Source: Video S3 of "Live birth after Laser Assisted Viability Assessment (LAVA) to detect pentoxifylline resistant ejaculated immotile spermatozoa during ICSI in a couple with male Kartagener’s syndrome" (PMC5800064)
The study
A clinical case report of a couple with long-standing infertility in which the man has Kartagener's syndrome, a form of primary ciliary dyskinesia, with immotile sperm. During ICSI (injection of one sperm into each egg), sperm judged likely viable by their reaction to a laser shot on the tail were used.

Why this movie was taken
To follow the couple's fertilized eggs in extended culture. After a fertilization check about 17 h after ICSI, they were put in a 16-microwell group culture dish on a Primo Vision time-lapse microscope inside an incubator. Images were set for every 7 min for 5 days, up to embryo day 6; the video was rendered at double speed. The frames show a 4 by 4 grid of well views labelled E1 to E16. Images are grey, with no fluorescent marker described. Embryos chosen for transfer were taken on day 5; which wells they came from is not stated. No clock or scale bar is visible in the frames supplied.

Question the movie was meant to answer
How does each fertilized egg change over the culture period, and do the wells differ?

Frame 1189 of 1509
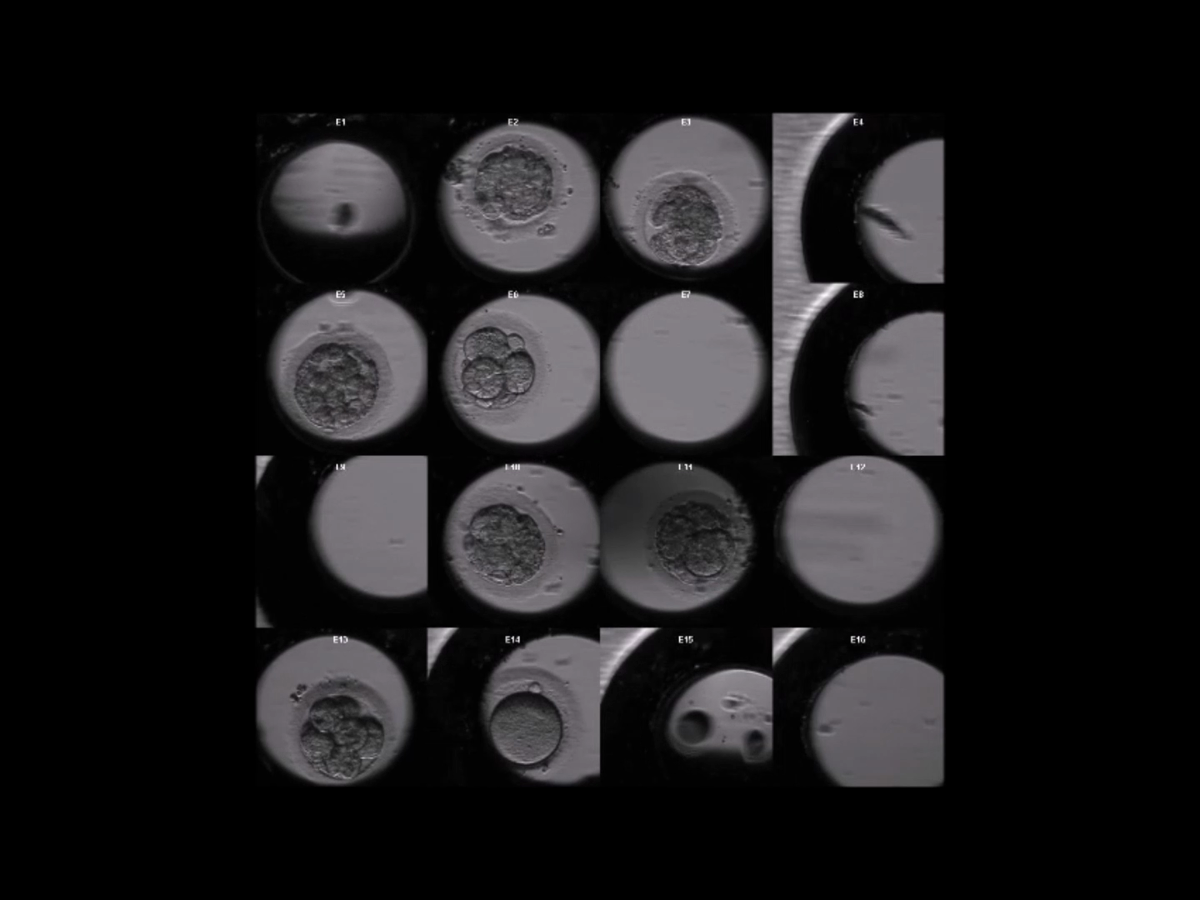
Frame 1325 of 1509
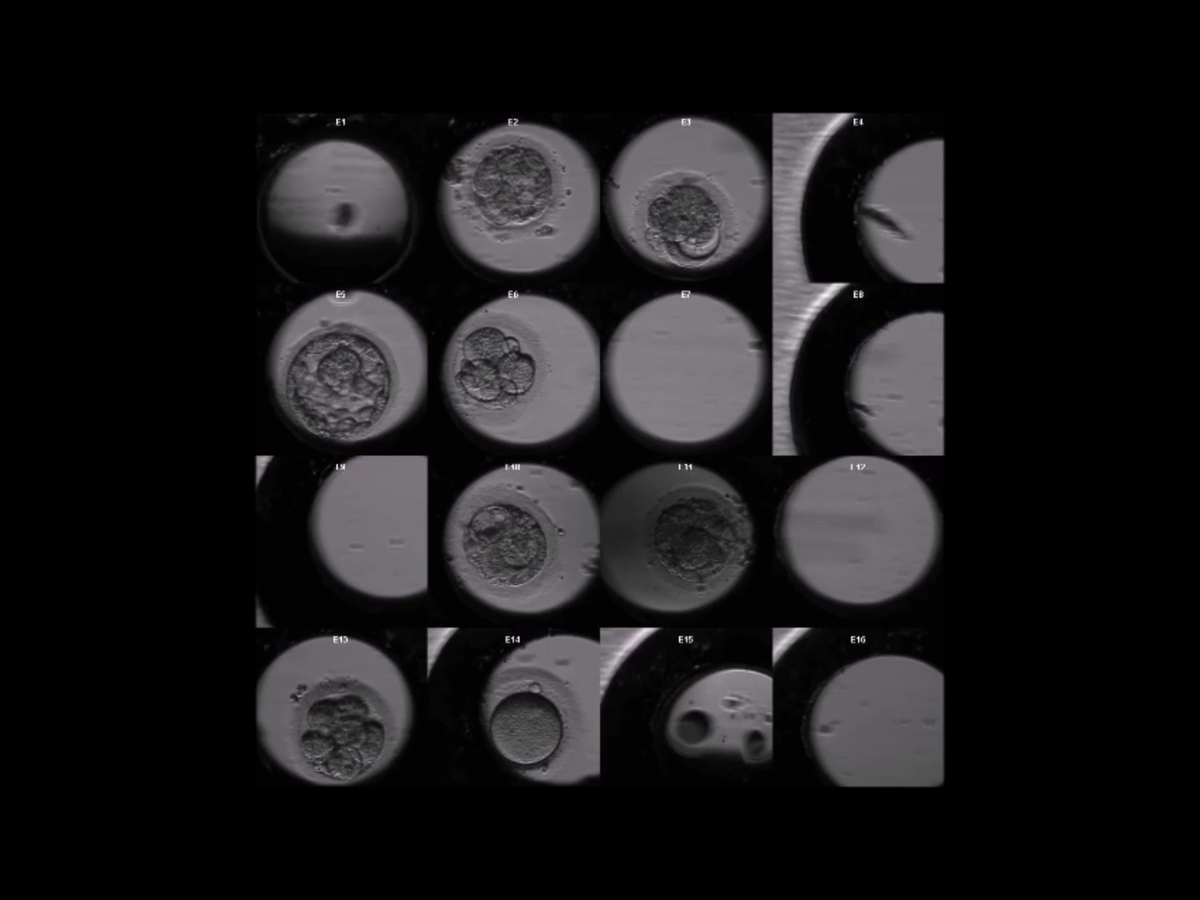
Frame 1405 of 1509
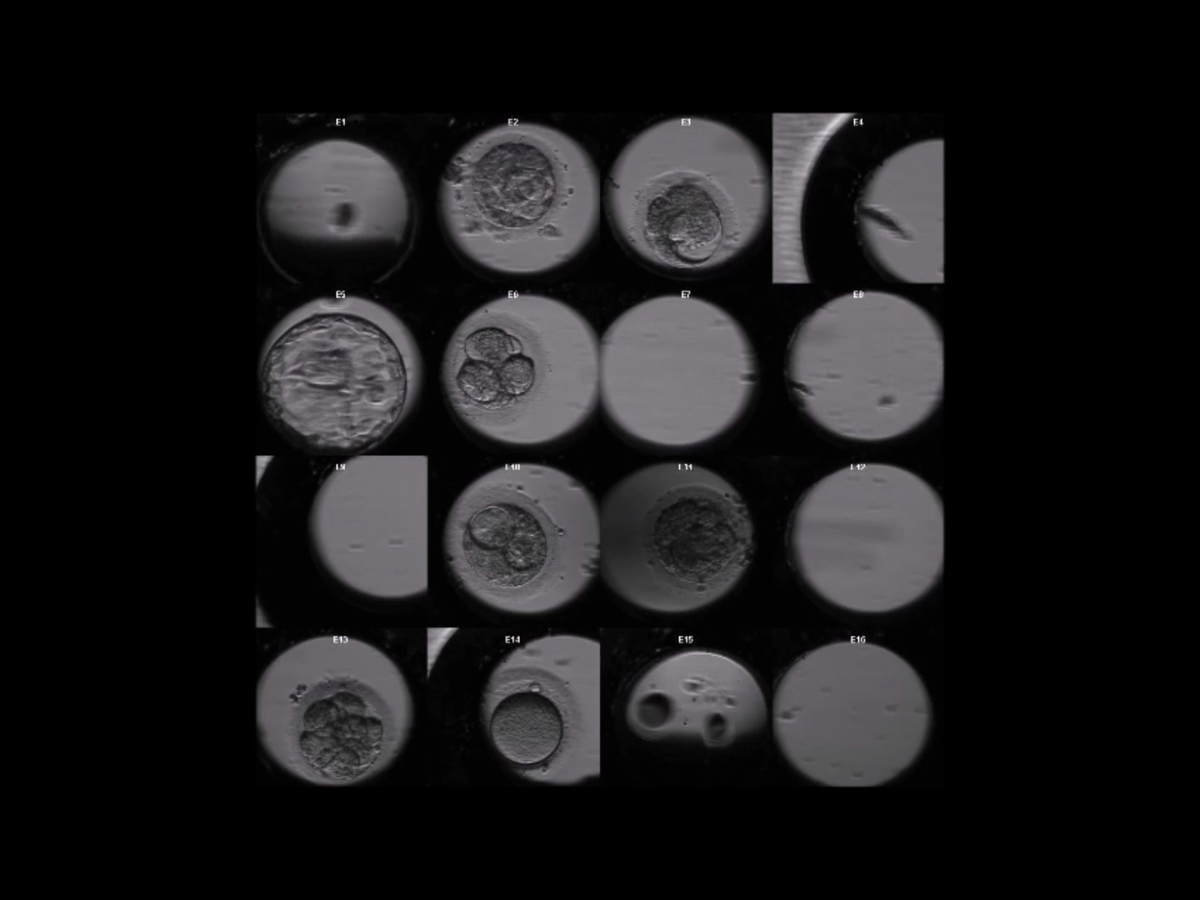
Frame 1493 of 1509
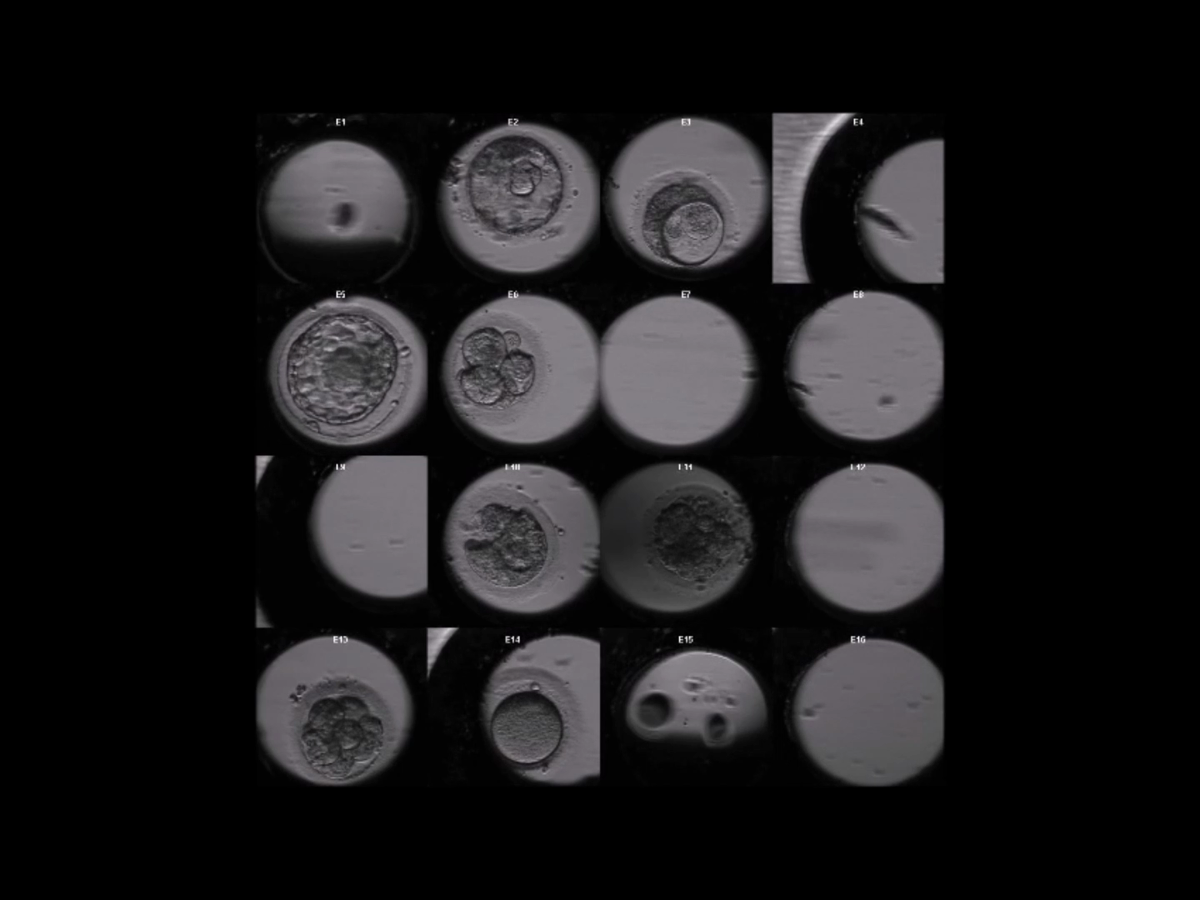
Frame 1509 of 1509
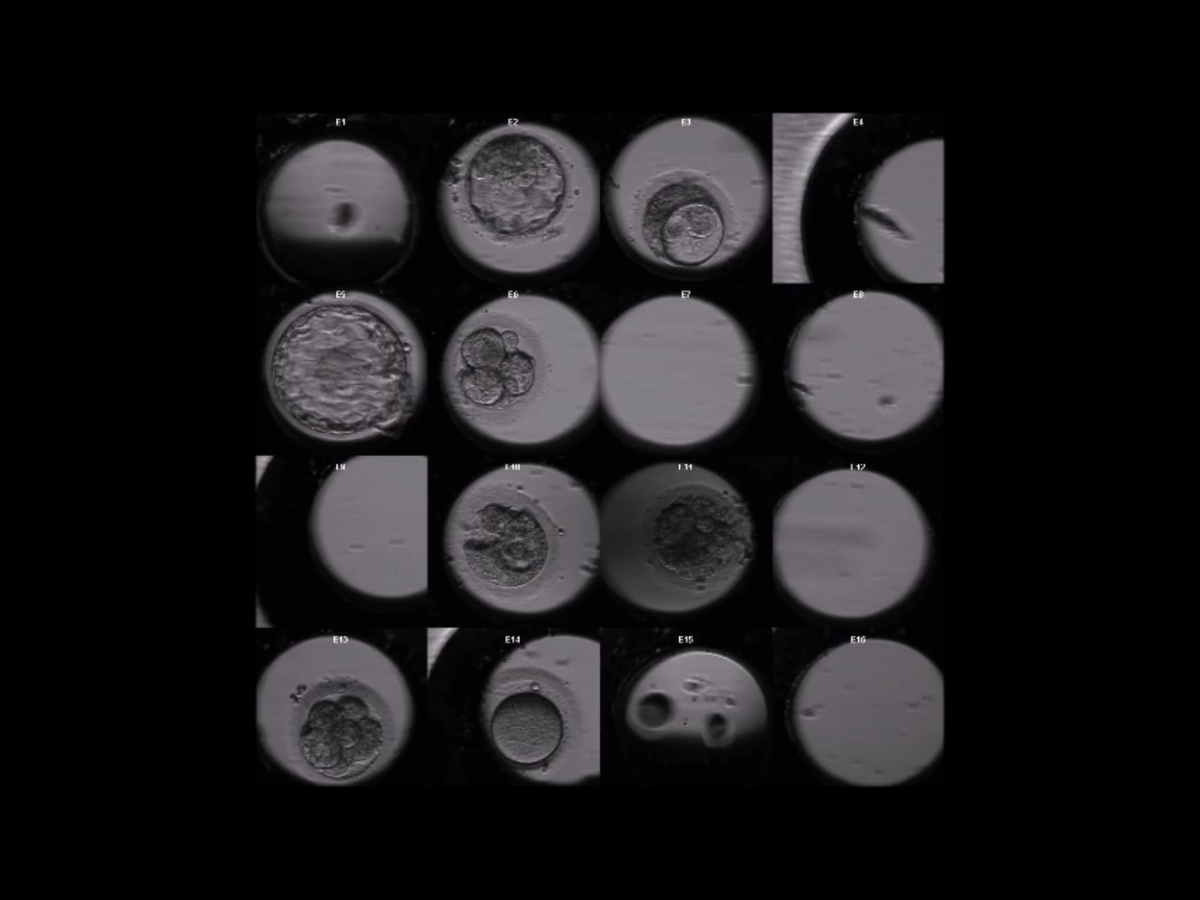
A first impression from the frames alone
Repeated blastocyst leaks that grow in size, each followed by rapid refilling. Seen: E5 expands, loses about a quarter of its volume near 1315, re-expands by 1379-1405, loses about half near 1417 (small at 1422), fills its well by 1465, collapses to about a fifth near 1482, and is largely refilled by 1509. Volumes are estimated from diameters. Established: human blastocysts do contract and re-expand. Inference: each larger expansion may raise wall tension until a weaker junction opens, so the outer layer could act as a pressure-release oscillator in which fluid pumping loads and junction failure unloads. Three events are too few to prove a trend.

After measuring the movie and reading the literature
Human blastocyst deflates three times, each time deeper
One human embryo in extended culture suddenly shrank and refilled three times, each time losing a larger share of its volume; this is a well-known behaviour and the movie cannot show its cause.

What cannot be tested comes first. No dye, junction marker or pressure reading exists, divisions cannot be scored, and only every third frame was available. The cause of these events is therefore open.

A blastocyst is a hollow ball whose outer cells pump salt inward; water follows and stretches the cell layer and the surrounding zona. In well E5 this ball fills and abruptly deflates near frames 1315, 1417 and 1483. Diameters fall from about 118 to 102, 146 to 115-120, and 161 to 95 pixels, or volume losses of about 36%, 47% and 80%. So 3 of 3 reported falls are real, each deeper than the last, and regrowth follows each, though the last is incomplete when the movie ends. The last peak is partly hidden by the well wall. A dip of about 6% near 1290 precedes them.

The shrinkage is not an artefact. Six other wells stay still, and E5's well rim keeps its size while the software re-centres the view.

The trend with peak size appears in E5 and, more weakly, in E2 (2 of 2 falls). In both, the larger peak is also the later one, so "bigger" cannot be separated from "later". Against a simple size limit, E2 lost about a third from a diameter smaller than the one at which E5 lost 6%, and E9 and E5 lost different amounts from nearly equal diameters.

One detail was missed by the first reader. In two falls the zona recoils and the cells stay close to it. In the third the cells peel away inside a zona that stays large, and strands bridge the gap. Material then protrudes at lower right, which suggests hatching.

The likely explanation is ordinary contraction and collapse. Tension opening a junction is plausible but unseen, and "oscillator" overstates three irregular events.

In what was read, the source paper does not report this; none of its four figures shows embryos and its other two videos show sperm. The nearest work, PMC11247853, covers single and multiple collapses in thousands of human blastocysts and already proposes pressure, transient junction separation, leakage and refilling. PMC6334947 links contractions to sparse outer cells.

The observation is confirmed and ordinary. Only the deepening of successive falls within an embryo remains as a weak lead, to be tested by fitting loss against peak size and event order separately in a large time-lapse archive.

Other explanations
1. Leaks during trophectoderm cell division (0.2). For: proposed in PMC11247853. Untested: divisions cannot be scored in these images.

2. Active contraction of the outer layer (0.15). For: in 1 of 3 falls the layer shrinks far inside a zona that stays large, so zona recoil alone cannot explain it. Against: elastic recoil of stretched cells would look the same.

3. Zona thinning, hatching or contact with the well wall making event 3 largest (0.4, compatible with the main reading). For: E5 reaches the wall before 2 of 3 falls; strands, vesicles and a late protrusion. Against: event 1 happened with free space around most of the embryo. Untested: zona strength.

4. Decline or stress after handling (0.15). For: E9 fell 18 frames after the 1165 disturbance, and 3 of 3 large E5 falls come after handling. Against: they start about 125 frames after 1189, and refilling did not slow. No undisturbed control dish exists.

5. Imaging artefact (under 0.02). Against: neighbouring wells still, rim size constant, visible separation from the zona.

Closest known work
Nearest: PMC11247853 (opened): 3288 human blastocysts scored for 1, 2, 3 or >=4 collapses, shrinkage and recovery time. It proposes rising pressure, transient junction separation, leakage, gap closure and re-expansion, plus division leaks. Same phenomenon and same mechanism. What is left: the passages read give first-collapse size, not whether successive losses deepen within one embryo; its supplements were not read.

PMC6993169 (opened): contraction versus collapse at 50% volume; cites repeated contraction in rabbit blastocysts in 1929; one human embryo with three collapses.

PMC6334947 (opened): same Primo Vision system, thawed human blastocysts, mean 2.0 contractions, more when trophectoderm cells are sparse; contraction size deliberately not classified.

PMC10546075 (opened): meta-analysis, 37% incidence; mechanism unclear.

PMC6993166 (opened, but the keyword search matched nothing; abstract): contractions and aneuploidy.

Not opened (abstracts only): PMC6773445, inner-ear pressure feedback; PMC8664257, inflation-deflation cycles in Hydra.

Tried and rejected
Against my reading: absolute diameter did not predict loss across E2, E5 and E9. My earlier statement that waiting time is rejected is narrowed: intervals of 25, 102 and 66 frames against losses of 36, 47 and 80% are not in the same order, but n=3 cannot reject it.

Failed measurements: texture segmentation of E2 included zona and debris and showed only small changes, so it does not confirm E2 losses; those rest on one edge trace and by-eye reading. E2 and E9 outlines include some zona or space, so losses are approximate. The high-contrast arc fit failed near the well wall; path tracing locked onto an inner arc near 1375-1390. Row profiles in a check did not give a usable zona diameter. A check used the wrong crop.

Rejected causes: dish motion, zoom, repeated frames.

